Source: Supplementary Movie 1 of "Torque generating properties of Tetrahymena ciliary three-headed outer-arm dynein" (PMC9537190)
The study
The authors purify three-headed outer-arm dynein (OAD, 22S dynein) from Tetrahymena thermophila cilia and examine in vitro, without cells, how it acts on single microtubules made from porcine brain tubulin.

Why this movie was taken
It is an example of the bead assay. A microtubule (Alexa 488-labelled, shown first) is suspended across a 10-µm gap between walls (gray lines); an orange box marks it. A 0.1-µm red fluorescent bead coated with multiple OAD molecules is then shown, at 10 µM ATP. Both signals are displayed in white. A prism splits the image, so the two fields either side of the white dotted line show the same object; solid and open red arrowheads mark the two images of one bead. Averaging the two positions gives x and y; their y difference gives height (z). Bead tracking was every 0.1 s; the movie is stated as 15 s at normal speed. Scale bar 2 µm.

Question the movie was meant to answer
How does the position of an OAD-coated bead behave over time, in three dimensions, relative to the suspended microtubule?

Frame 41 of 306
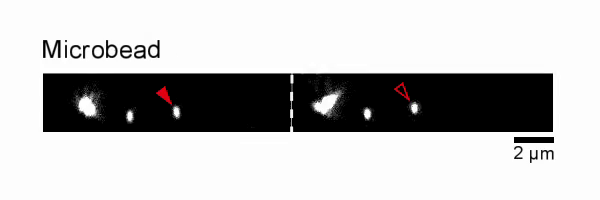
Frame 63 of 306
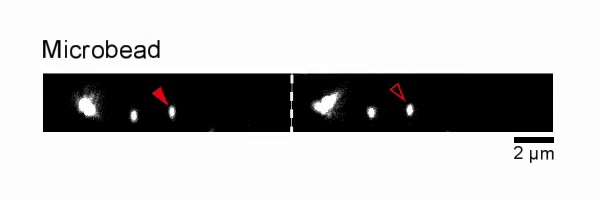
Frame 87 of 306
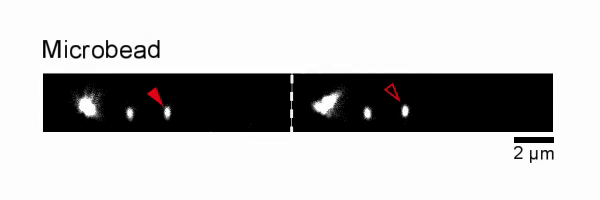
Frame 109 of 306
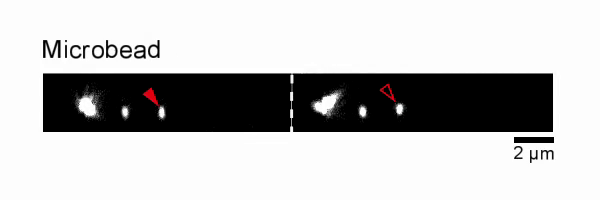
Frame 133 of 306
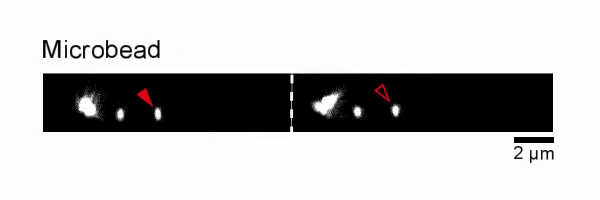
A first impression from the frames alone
Steady circling switches on only after about 0.9 µm of nearly irregular travel. Seen: the bead advances roughly 0.9 µm between frames 41 and 134 without an ordered cycle, a distance that would hold about two turns at the later pitch. Circling then begins as the bead speeds up. Inference: helical motion is not a fixed result of each forward step. It may need a certain number or arrangement of engaged dyneins, or may have been blocked at first by strongly bound heads that resisted rotation. One bead cannot separate these.

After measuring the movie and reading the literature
Dynein bead advanced before it began steady circling
One bead pulled by cilia motors moved about 1.3 micrometres along a microtubule with only a slow partial turn before it began regular circling and then sped up, and the paper's plotted track of this bead starts where the regular circling starts.

What cannot be tested here comes first: the cause. There is one bead, one onset, no motor count and no second bead movie.

The onset itself is real. I tracked both prism images of the bead. Frames 138-224 reproduce the published y and z curves at r = 0.998, with residuals of 3-4 nm. The match shows that the printed scale bar is about 1.4-fold too long, so the reader's 0.9 um is about 1.3 um. It also shows that the published trace begins where steady circling begins. The 4.8 s before it is in the movie but not in Figs 1-3 or the text. I could not obtain the Supplementary Figures or source data.

In frames 56-136 the bead travelled 1.10 um, room for 1.8 turns at the later pitch. The helix at that pitch was 16 nm, no larger than its left-handed counterpart, against 74-90 nm in 12 of 12 overlapping later windows. An added full-sized helix was recovered, so noise did not hide one. Net turning had a median of 0.56 and reached 1.0 for none of 49 axes; the most generous tilted axis gave 1.11.

Some measurements go against the reader's wording. The early motion is not simply irregular: it includes a slow right-handed swing, and z moves nearly as far as later. The bead was turning slowly rather than not at all.

Rotation rose to 0.82 rev/s at about frame 134 and speed to 0.52 um/s at about frame 144. Rotation led by 0.5 s (95% 0.3-0.8 s), so speed-up is unlikely to be the trigger. Yet slow travel may still go with poor turning. After frame 226 the bead slowed and, depending on the axis, made between none and one turn where 1.5 were expected. Glare makes that stretch unreliable, so I cannot say that the change was one-way.

Turning per unit of travel therefore varied within this bead, which supports the first half of the reader's inference. The second half, a required motor number or a head that resists rotation, is untested. A change in the engaged dyneins is my preferred cause (about 45%); a local track feature, coupling to speed and a chance lull remain open.

The nearest paper opened, on kinesin-6 beads, reports rotation pausing while travel continues; cytoplasmic dynein beads switch handedness. What is left as new is a single outer-arm dynein case, and the fact that the example trace was cropped to its circling part. Whether the other 31 traces were cropped alike is unknown.

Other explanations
(a) Same-pitch turning hidden by noise: about 3%; injected helix recovered, noise 11-14 nm.
(b) Local track feature or tether near mid-gap: about 20%; the second bead does not cross that stretch, so not testable. Supertwist alone (7-8 um pitch) is too long.
(c) Disturbance by the second bead, which jumps and blurs at frames 42-66: plausible for the z jump at frames 50-54; weak turning lasts to about frame 130. Neighbour correlation -0.13 in y, 0.37 in z, so some shared z motion remains. About 8% as sole cause.
(d) Microtubule bending that shifts the axis and hides turns: about 7%; fixed and tilted axes give at most 1.11 turns, but an axis moving in time was not tested and the microtubule image was too faint to locate it.
(e) Slow travel itself goes with poor turning: about 20% and NOT excluded; overlaps with the motor-set reading. In frames 226-272, at 0.35 um/s, the paper's axis gives 0 turns, while 343 other axes give a median of 0.96 (range -0.06 to 1.08) in 0.93 um, against 1.5 expected. Glare from the aggregate worsens the fit there (residual 20-30 against 14-15). Against it as the trigger: rotation rises before speed.
(f) Chance lull of an unchanged stochastic stepper: about 15%; disfavoured by a check, but one event from a picked stretch cannot exclude it.

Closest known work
Nearest: PMC7876049 (passages opened), beads with many kinesin-6 motors on suspended microtubules, same tracking method: rotation pauses and reverses while forward travel persists. Same: uncoupling of turning from travel. Left as new: one outer-arm dynein bead, weak turning followed by steady turning with a speed-up; the passages read describe no such onset.
PMC4137274 (passages opened): cytoplasmic dynein beads switch handedness within a run (4 of 67 and 8 of 33 rotations), single dyneins lack regular helices, motor exchange proposed. Differs: here net turning was weak, then steady, with no clear reversal.
PMC9537190 (source, opened): one-way helices in 32 beads; omits this stretch.
PMC9767927 (keyword passages only): no matching onset in what was returned.
PMC10987665 (abstract only): kinesin-5 sidestepping ratio varies with ATP.

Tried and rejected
Printed scale bar as calibration (disagrees with Fig. 1c and gap lines). First alignment of Fig. 1c to frames 150-236 (r about 0.8; replaced by 138-224). Helix fits to windows of about one pitch or less: drift mimics a helix; the half-segments 42-88 and 88-134 taken alone gave right-handed amplitudes of 0.50 and 0.63 px, which cancel when joined. Locating the axis from the microtubule image: too faint and masked by the orange box. My first claim that turning clearly continues at low speed near the end: withdrawn, it depends on the axis. Net angle from a single axis: replaced by axis grids.

